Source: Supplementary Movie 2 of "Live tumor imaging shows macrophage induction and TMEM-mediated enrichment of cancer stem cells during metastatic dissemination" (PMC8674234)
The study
The authors use multiphoton microscopy through a mammary imaging window to film human MDA-MB-231 breast cancer cells growing as orthotopic tumors in living, anaesthetised immunodeficient mice. A SORE6>GFP reporter, switched on by the stem cell factors SOX2/OCT4 or their paralogs, tells stem-like cells (SORE6+) from other tumor cells (SORE6-).

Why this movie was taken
It is one of a pair used to look at the motility of the two cell types; this one follows a SORE6- (non-stem) cell, and its partner, Movie 1, a SORE6+ cell. Red is tdTomato, a volume marker in all tumor cells; SORE6+ cells would also carry GFP and look yellow to green. Blue is probably second harmonic signal from matrix fibers, but this is not stated for this movie. A white arrowhead is drawn on the frames, presumably marking the followed cell. Single panel, 13 frames; the printed clock runs from 00:00:00 to 00:27:30, read as h:min:s. No scale bar is visible in the frames seen.

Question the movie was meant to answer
Does the marked tumor cell change position or shape over this period, and if so, how far and in which direction?

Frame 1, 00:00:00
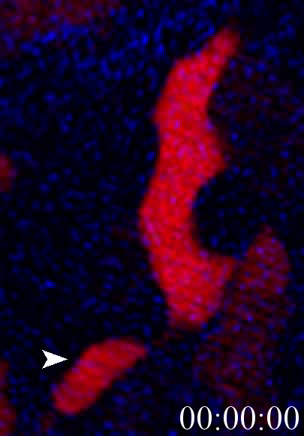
These are human MDA-MB-231 breast cancer cells inside a living mammary tumor, where they share space with matrix fibers, vessels and host stromal cells. In other work, this mesenchymal-like line migrates by cycles of actin-driven protrusion, adhesion to matrix and actomyosin contraction of the rear, and a small share of cells can also switch to a rounded, weakly adhesive amoeboid mode as the matrix around them changes [PMC11327030]. tdTomato fills the cytoplasm, so it reports each cell's outline, while GFP would report SOX2/OCT4-type activity. The marked cell shows tdTomato without evident GFP, as expected for a non-stem SORE6- cell, and the question is whether it moves or reshapes over about half an hour.

At the start the marked cell is a compact, elongated body with smooth sides, slightly narrower at the end facing its large neighbor, and no long protrusion. That elongation gives it an axis, but one frame cannot say which end, if either, leads. The neighbor, one long cell or several in contact, bends around an unlabelled rounded space that could be a host cell, a vessel or a matrix pocket. Dimmer tumor cells nearby probably lie partly out of the focal plane. The presumed matrix signal shows faint, straight fibers only near the neighbor's far end; around the marked cell it is speckle, so no fiber track can be assigned to it.

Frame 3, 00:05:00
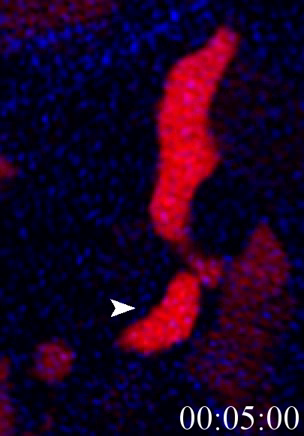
The marked SORE6- cell is migrating: in five minutes it travels about nine tenths of its own length toward its large neighbor, and it speeds up, covering about a third of a length in the first half and more than half a length in the second. The narrower end leads. It first reaches forward while the rear thins to a dim neck and knob, then the body bends into the space beside the neighbor. This sequence fits actin-driven extension followed by rear contraction, though neither is labelled. The dim tumor cell alongside hardly shifts, so tissue drift cannot explain the movement.

The neighbor's near end gives way while its far tip stays put, leaving a thin, dim bridge to a small piece, and this edge also moves more than twice as far in the second half. The neighbor loses about a third of its visible tdTomato without widening, so part of it is probably sliding out of the focal plane rather than simply contracting. The marked cell enters the vacated ground, perhaps along a shared path, as in the streaming seen in other tumors. A small rounded tdTomato body now lies behind the cell. It may be a shed piece of rear cytoplasm, but it does not sit where the knob was, so another cell entering the focal plane is also possible.

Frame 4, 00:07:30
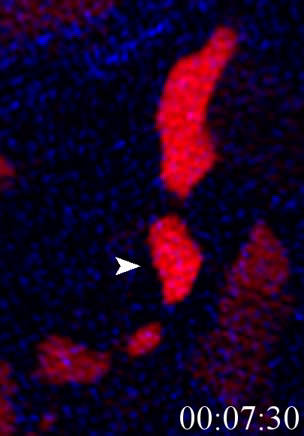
The marked SORE6- cell keeps migrating and turns to follow its neighbor. In 2.5 minutes its center advances by more than half its body length, about as fast as in the step just before, and the bent body swings into line with the neighbor's long axis. Its front is now blunt and its rear tapers, as if the trailing cytoplasm has been pulled forward, probably by actomyosin. The dim cell alongside and the neighbor's far tip stay put, so this is not tissue drift.

The neighbor's near end gives way again, by nearly the same distance as the marked cell advances, and the marked cell fills the space but leaves a narrow gap. The neighbor loses another fifth of its visible tdTomato with its width unchanged, which again points to exit from the focal plane more than to contraction. The neighbor's small piece is gone: retracted, out of focus or hidden by the marked cell. Behind, the rounded body has lengthened toward the marked cell's old position, so a following cell now seems likelier than shed cytoplasm. The bright fragment ahead of it could be the marked cell's lost tail or the follower's front. A line of cells sharing one path fits streaming, though passive transport along a channel remains possible.

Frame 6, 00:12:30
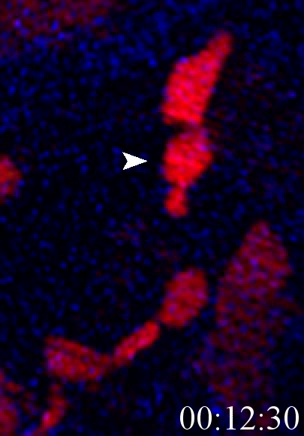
The marked SORE6- cell makes a slow step and then a fast one along the same path. Its center moves about a quarter of a body length in the first 2.5 minutes while its tapered rear fills out into a smooth oval, no rounder overall than before. In the next 2.5 minutes it moves about four fifths of a body length, its longest step so far, ending almost against its neighbor. With the fast step its rear again narrows to a neck and knob, so this recurring shape probably reflects repeated front advance and rear contraction, or squeezing through a tight spot.

The neighbor loses nearly half its visible length and more than half its tdTomato while its far tip barely shifts, so some of it has probably left the focal plane. Its near end also moves slowly and then fast, so the two cells change pace together, as cells sharing a guide or a common push would. Identity across the fast step rests on the arrowhead.

Behind, the fragment now joins the rounded body, and a swelling bulb grows ahead of it onto ground the marked cell has left. That favors a follower, or several touching cells, over a lost tail. The body behind barely moves and the dim cell alongside stays put, which argues against bulk drift, but flow in a channel is not excluded.

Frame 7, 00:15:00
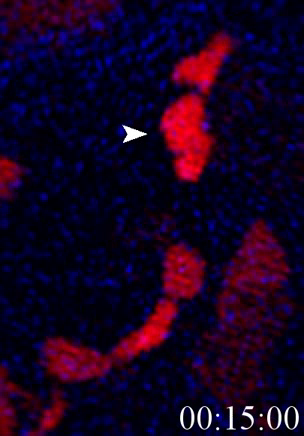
The marked SORE6- cell keeps advancing on the same heading, at an intermediate pace: front and rear both move about a third of its length. The rear neck has filled out and the knob now merges broadly with the body, so trailing cytoplasm has probably been drawn forward, as expected when rear contraction catches up with front extension. The whole cell is now just past where the neck was, so release from a tight spot fits equally well.

The neighbor's near end gives way by a similar distance, keeping the gap narrow, and becomes notched facing the marked cell. Its far tip holds, so it may be deforming, leaving the focal plane, or both.

Behind, the bulb advances nearly as far while the link to its stationary rear body lengthens and brightens. This stretching of an anchored chain looks more like active following than free drift, although flow could also draw out a tethered cell. The dim cell alongside again stays put.

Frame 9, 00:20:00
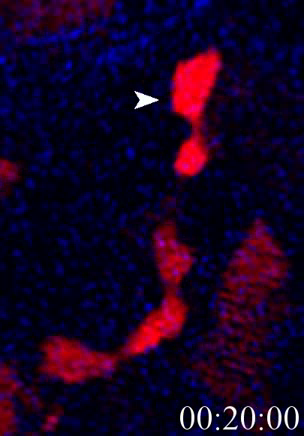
The marked SORE6- cell stretches rather than moves as a whole: its front advances about half its starting length, mostly in the first half of the interval, while its rear barely shifts. The marked outline ends roughly 50% longer, and its middle thins to a thread-like neck, about an eighth of the front body's width, tying that body to a rounded rear knob. If this is all one cell, front extension is probably outrunning rear release, with the knob still stuck or held at a constriction that pinches the cell. The filled-out neck in the last note was therefore temporary, not lasting release.

The neighbor is no longer separate, and its far tip is gone. As it disappears, the marked outline gains about a fifth in area and a third in tdTomato, nearly all that the neighbor had left. The neighbor therefore probably overlaps or presses against the marked cell's front, more than having simply left the focal plane, and the extension is overestimated by that amount.

Behind, the chain's bulb tapers forward as the brighter link thickens and shifts toward it, while the rear body stays anchored. The dim cell alongside again holds still, so drift is not responsible.

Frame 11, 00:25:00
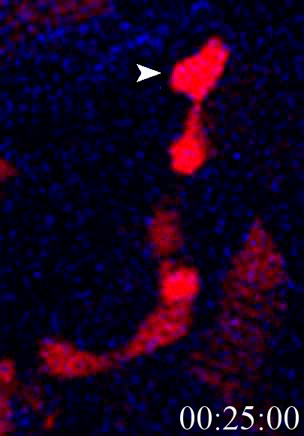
The marked SORE6- cell still advances, but only at its front. The leading body moves forward about a tenth of the cell's present length, mostly in the second half, and draws into a pointed tip that reaches the place where the neighbor's far tip had been. The rear knob stays put, so the thread-like neck lengthens by about a quarter to a half, while its narrowest part becomes no thinner. This fits a front pulling on a tail that fails to release, with cytoplasm fed into the neck as it lengthens. The narrowest point travels forward with the leading body, which weakens my earlier idea of a fixed constriction. The knob could also be a separate cell touching the first, since the arrowhead follows only the leading body, and that body may include what was the neighbor. Complete severing is not shown.

Behind, the chain's bright part shifts forward, rounding up behind the dim leading patch, now almost separated from it. The rearmost body stays anchored. Several cells in a stream are therefore likelier than one long follower, though focal changes could contribute. The dim cell alongside holds still.

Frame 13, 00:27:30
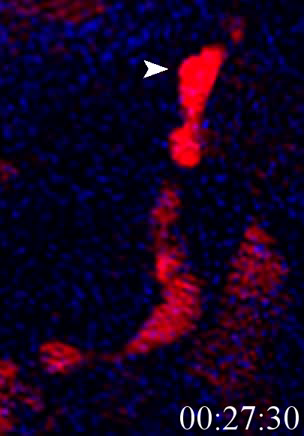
The marked SORE6- cell stops extending and shortens: its knob moves toward the leading body while that body draws back slightly, so the whole shape loses about a tenth of its length. The thread widens into a short neck as tdTomato-filled cytoplasm tapers back from the slimmer leading body. This suggests stored tension, probably with actomyosin contraction, drawing both ends together. If the knob is the tail, its advance shows it was only temporarily held. The narrowest point now lies beside the knob, further evidence against a fixed constriction, though two touching cells remain possible. The small tdTomato spot ahead stands where the neighbor's far tip used to be, so it may be the neighbor coming back into focus, as well as a detached tip or another cell.

Behind, the chain's front advances and rejoins its bright part, while the link to the anchored rearmost body thins. That body also loses about half its visible area, all from its forward side, as if its cytoplasm were being drawn into the chain or leaving focus. The dim cell alongside barely shifts.

Adding the earlier steps, the marked cell has moved roughly three starting lengths along its neighbor's path, if the arrowhead follows one cell: fast steps first, then stretching.

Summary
MDA-MB-231 cells in a living mammary tumor often move by protruding, gripping matrix and contracting the rear. Here tdTomato reports cell shape, so motors and adhesions are inferred. The marked SORE6- cell starts compact and elongated (00:00:00). By 00:07:30 it has moved more than one starting length, speeding up after a slower first step, and has turned into its neighbor's path as the neighbor's near end gives way. It pauses as a smooth oval, then makes its longest step, and by 00:15:00 has covered about two and a half lengths. By 00:20:00 the marked outline has stretched by about half, its leading body joined by a thread-like neck to a rear knob, while the neighbor is no longer separate. The neck lengthens without thinning further by 00:25:00, then shortens and widens by 00:27:30 as the knob catches up slightly. This fits front advance, delayed rear release and partial recoil. The outline stays smooth, without spike-like protrusions; the study calls such fast SORE6- movement amoeboid. Behind it, other tumor cells form a chain whose front advances from an anchored rear, while a dim cell alongside stays nearly still.

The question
Yes, the marked cell changes both position and shape. It travels roughly three starting lengths, first toward its large neighbor, then along the neighbor's long axis toward its far tip. Frames 00:00:00, 00:07:30 and 00:15:00 show most of this; 00:20:00 to 00:27:30 show stretching and partial shortening with little net advance. The nearly stationary dim cell excludes simple tissue drift. The movie answers clearly on direction and on large movement, but only partly on exact distance: no scale bar is visible, identity rests on the arrowhead, and from 00:17:30 the leading body probably includes some of the neighbor. One cell cannot show how SORE6- and SORE6+ cells differ, although the SORE6+ cell in Movie 1 shifts by only about half its own length in a similar time. In other MDA-MB-231 tumors, fast-moving cells likewise travel singly or in streams, distinct from slow cells with small protrusions [PMC4227649].

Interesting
First, the neighbor, marked cell and chain use the same curved path in succession, and they share a pace: the neighbor's near end and the marked cell step slowly and fast together, and the chain's front slows as the marked cell does. This could be streaming along matrix or a vessel, or passive transport or a common push in a channel. Presumed matrix fibers are visible near the path's far end, but none runs along the path; in other mammary tumors streaming cells use fibers under 3 µm wide [PMC8234170], which could be missed here. I am fairly sure of the shared path, less sure of the shared pace, which rests on few steps, and unsure of its nature. Labelled vessels, stronger matrix signal and local blocking of myosin or adhesion could separate these.

Second, the neck and knob form, fill out and return. At 00:20:00 an unlabelled rounded gap indents the neck, so a host cell might press there; delayed rear release or two touching cells are alternatives. Confidence is moderate for the shape, low for the cause. Membrane and nuclear labels, myosin reporters and macrophage labelling in z-stacks would test it.

Third, the neighbor loses tdTomato steadily from the first minutes, about half of it by 00:10:00, with its far tip fixed and no widening. It is therefore probably moving out of the focal plane, perhaps as the front of the same stream, rather than contracting on contact. What remains at 00:15:00 reappears almost entirely within the marked outline at 00:17:30, as overlap or close contact would produce. The marked cell slows around then, so contact might hold it back. Confidence is moderate for exit and overlap, low for any effect of contact. Sparse multicolor labelling with fast z-stacks would decide.

